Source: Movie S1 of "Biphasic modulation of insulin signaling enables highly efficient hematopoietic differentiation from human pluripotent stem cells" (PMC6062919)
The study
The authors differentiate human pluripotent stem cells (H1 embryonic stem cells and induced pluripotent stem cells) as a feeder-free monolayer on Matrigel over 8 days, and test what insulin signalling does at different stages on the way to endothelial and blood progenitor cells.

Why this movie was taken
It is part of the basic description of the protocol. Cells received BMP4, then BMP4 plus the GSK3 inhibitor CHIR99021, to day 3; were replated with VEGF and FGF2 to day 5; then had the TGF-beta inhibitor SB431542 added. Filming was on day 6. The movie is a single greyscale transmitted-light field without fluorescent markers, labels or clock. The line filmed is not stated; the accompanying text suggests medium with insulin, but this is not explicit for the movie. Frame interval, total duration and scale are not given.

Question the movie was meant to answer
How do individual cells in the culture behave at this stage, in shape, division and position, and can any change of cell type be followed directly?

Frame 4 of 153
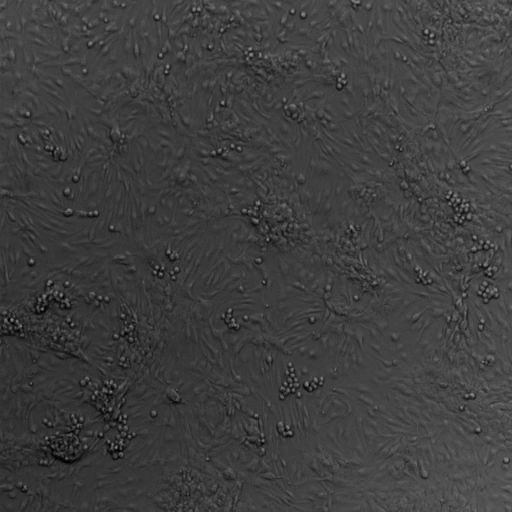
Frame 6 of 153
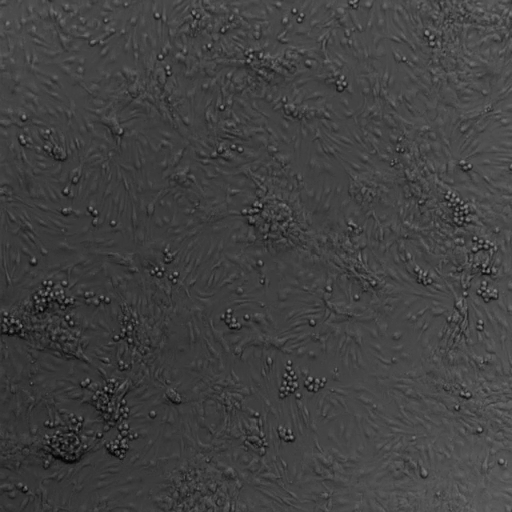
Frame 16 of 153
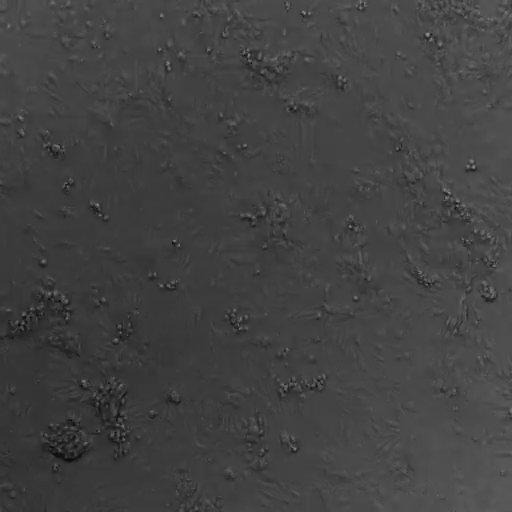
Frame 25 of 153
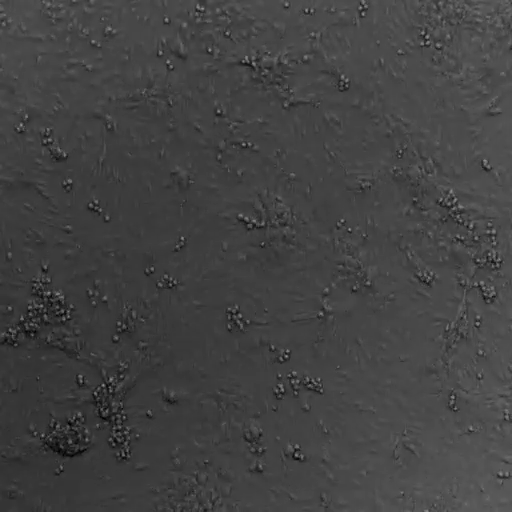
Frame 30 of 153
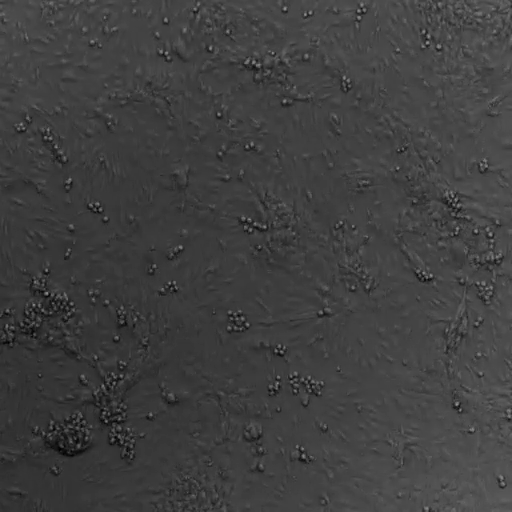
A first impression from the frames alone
Daughters keep the parent's attachment state. Seen: round cells that become two (frames 85-87, 97-98, 127-128, 132-133) leave round daughters, and the frame 98 pair is round to the end. Sheet cells that round and split (frames 3-16, 39-42, 123-138) give daughters that flatten, dim or leave view. Inference: attachment state is inherited through mitosis, so the two populations may already be separate lineages on day 6, with conversion rare compared with expansion of cells already released. There are only a handful of cases and no furrow is resolved.

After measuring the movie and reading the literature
Round blood-like cells divide into round daughters
Six isolated round cells in this culture each split into two cells that were still round hours later, but too few flat-cell divisions could be read, and one possible mixed outcome was seen, so the film does not show that flat and round cells are separate lineages.

The test the claim most needs, many sheet-cell divisions with daughters followed, could not be met. Further searching found no clean new case and one possible exception. Lineage itself is untestable here: there are no markers and only hours of film.

What can be seen is simple. Six isolated round cells can be read through a split, and 6 of 6 leave two round cells. Two need caution. The cell at 92,39 doubles at frame 79 but is often a single unresolved spot until about 122. The cell at 46,177 leaves a pair that appears held to the sheet for about 25 frames before both are plainly round. The reader's 127-128 event seems to be the frame-98 pair moving apart.

Only two sheet-cell divisions are clear. A spindle cell rounds at frames 2-3, splits at 7 and fades by 14, while the whole movie is losing detail. Another splits at 132-133 and fades in normal detail. A body near 370,180 may split at frame 116 and leave one round cell, exactly the outcome that would refute the claim, though a passing cell is possible.

The proposed meaning, two separate lineages with conversion rare, is not supported. One spindle cell near 228,72 thickens over frames 69-89, dims, and is replaced in the same place at 93 by one free round cell that stays single. Its identity across two dim frames is inferred, and it is one candidate. Still, daughters resembling their parent for a few hours would be expected whether or not sheet cells also convert.

The source paper already prints one of these divisions. Landmarks place Fig 2c at frame 1 of this movie, and its cell is the one that splits at frame 79. The authors use it to validate endothelial-to-haematopoietic transition. In the film that cell is already raised at the start and fully round well before dividing, so its conversion is at best partly recorded. The time match is imperfect: the last printed panel would fall after the movie ends.

The ordinary account is enough. Rounded blood progenitors proliferate, as the paper's expression data suggest and Canu and colleagues describe in human cultures, and sheet cells round for mitosis. Release of round cells from endothelial sheets was filmed long ago, as a review recounts. What remains new is five more examples and a caution about one figure panel. Nuclear-labelled tracking with CD43 and VE-cadherin reporters would be needed for more.

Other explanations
1. Attachment state inherited, lineages already separate (about 7%). For: 6 of 6 and 2 of 2 clear cases match the parent. Against: 228,72 conversion candidate; possible mixed outcome at 370,180; daughter shape over hours is not a lineage test.
2. Sheet divisions sometimes release one round daughter, i.e. release at mitosis (about 15% that it occurs in this field). For: 370,180 at 114-124. Against: textured background, a moving cell is not excluded; seen once.
3. Compression or focus loss makes sheet daughters seem to flatten (about 50% for case a, 10% for case b). For: detail collapses at about frames 10-25. Against: neighbouring round cells stay bright; b is outside the dip.
4. Round 'divisions' are two cells meeting or unstacking (about 5% for cases 2-5, about 20% for the exact split frame of case 1, 10% for case 6). For: 192,212 and 209,204 were encounters; case 1 is single-peaked for long stretches. Against: no second cell is seen approaching.
5. The 228,72 cell died or left and another round cell arrived (about 25%). For: dim gap at 90-92. Against: the new cell appears in the same place with none approaching.

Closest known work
Nearest: PMC6062919 (source, opened): Fig 2c already prints one round-to-two-round division from this movie. What is left as new is five more such divisions and the note that the printed cell was already raised at the start; no new phenomenon.
PMC7329542 (Canu 2020, opened, keyword passages): hPSC-derived endothelium largely quiescent, round blood clusters highly proliferative, cell-cycle re-entry needed for EHT. Same: dividing cells are the round cluster cells. Differs: no scoring of daughter attachment in the passages read.
PMC4805691 (review, opened, keyword passages): summarises Eilken 2009 time-lapse, endothelial sheets giving free round CD45+CD41+ cells. Same: sheet to round release. Differs: mouse, with markers. The Eilken paper itself was not opened.
PMC10484973 and PMC5748852: abstracts only; no matching claim seen.

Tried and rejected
Birth sorting: 58 of 318 long round tracks began more than 8 px from a round spot, but many of the 16 viewed were moving cells or abrupt codec appearances; no conversion rate claimed. Split finder: 46 hits, 16 viewed, many encounters or texture. Transient-round search: 27 candidates, one clear sheet mitosis. Sudden-rounding search: 52 candidates, 42 shown, 10 not viewed; it recovered 228,72 and gave 370,180 and 246,109, but no clean new sheet division. 379,115 at 68-70 unreadable. Conversion candidates 98,156 (identity lost at 63-78), 64,22 and 130,93 (debris or neighbours nearby) not counted; 149,307 was an arriving cell. Spot counts rise from 173 (frame 31) to about 300 but detail recovers over the same frames, so this is not a growth rate.

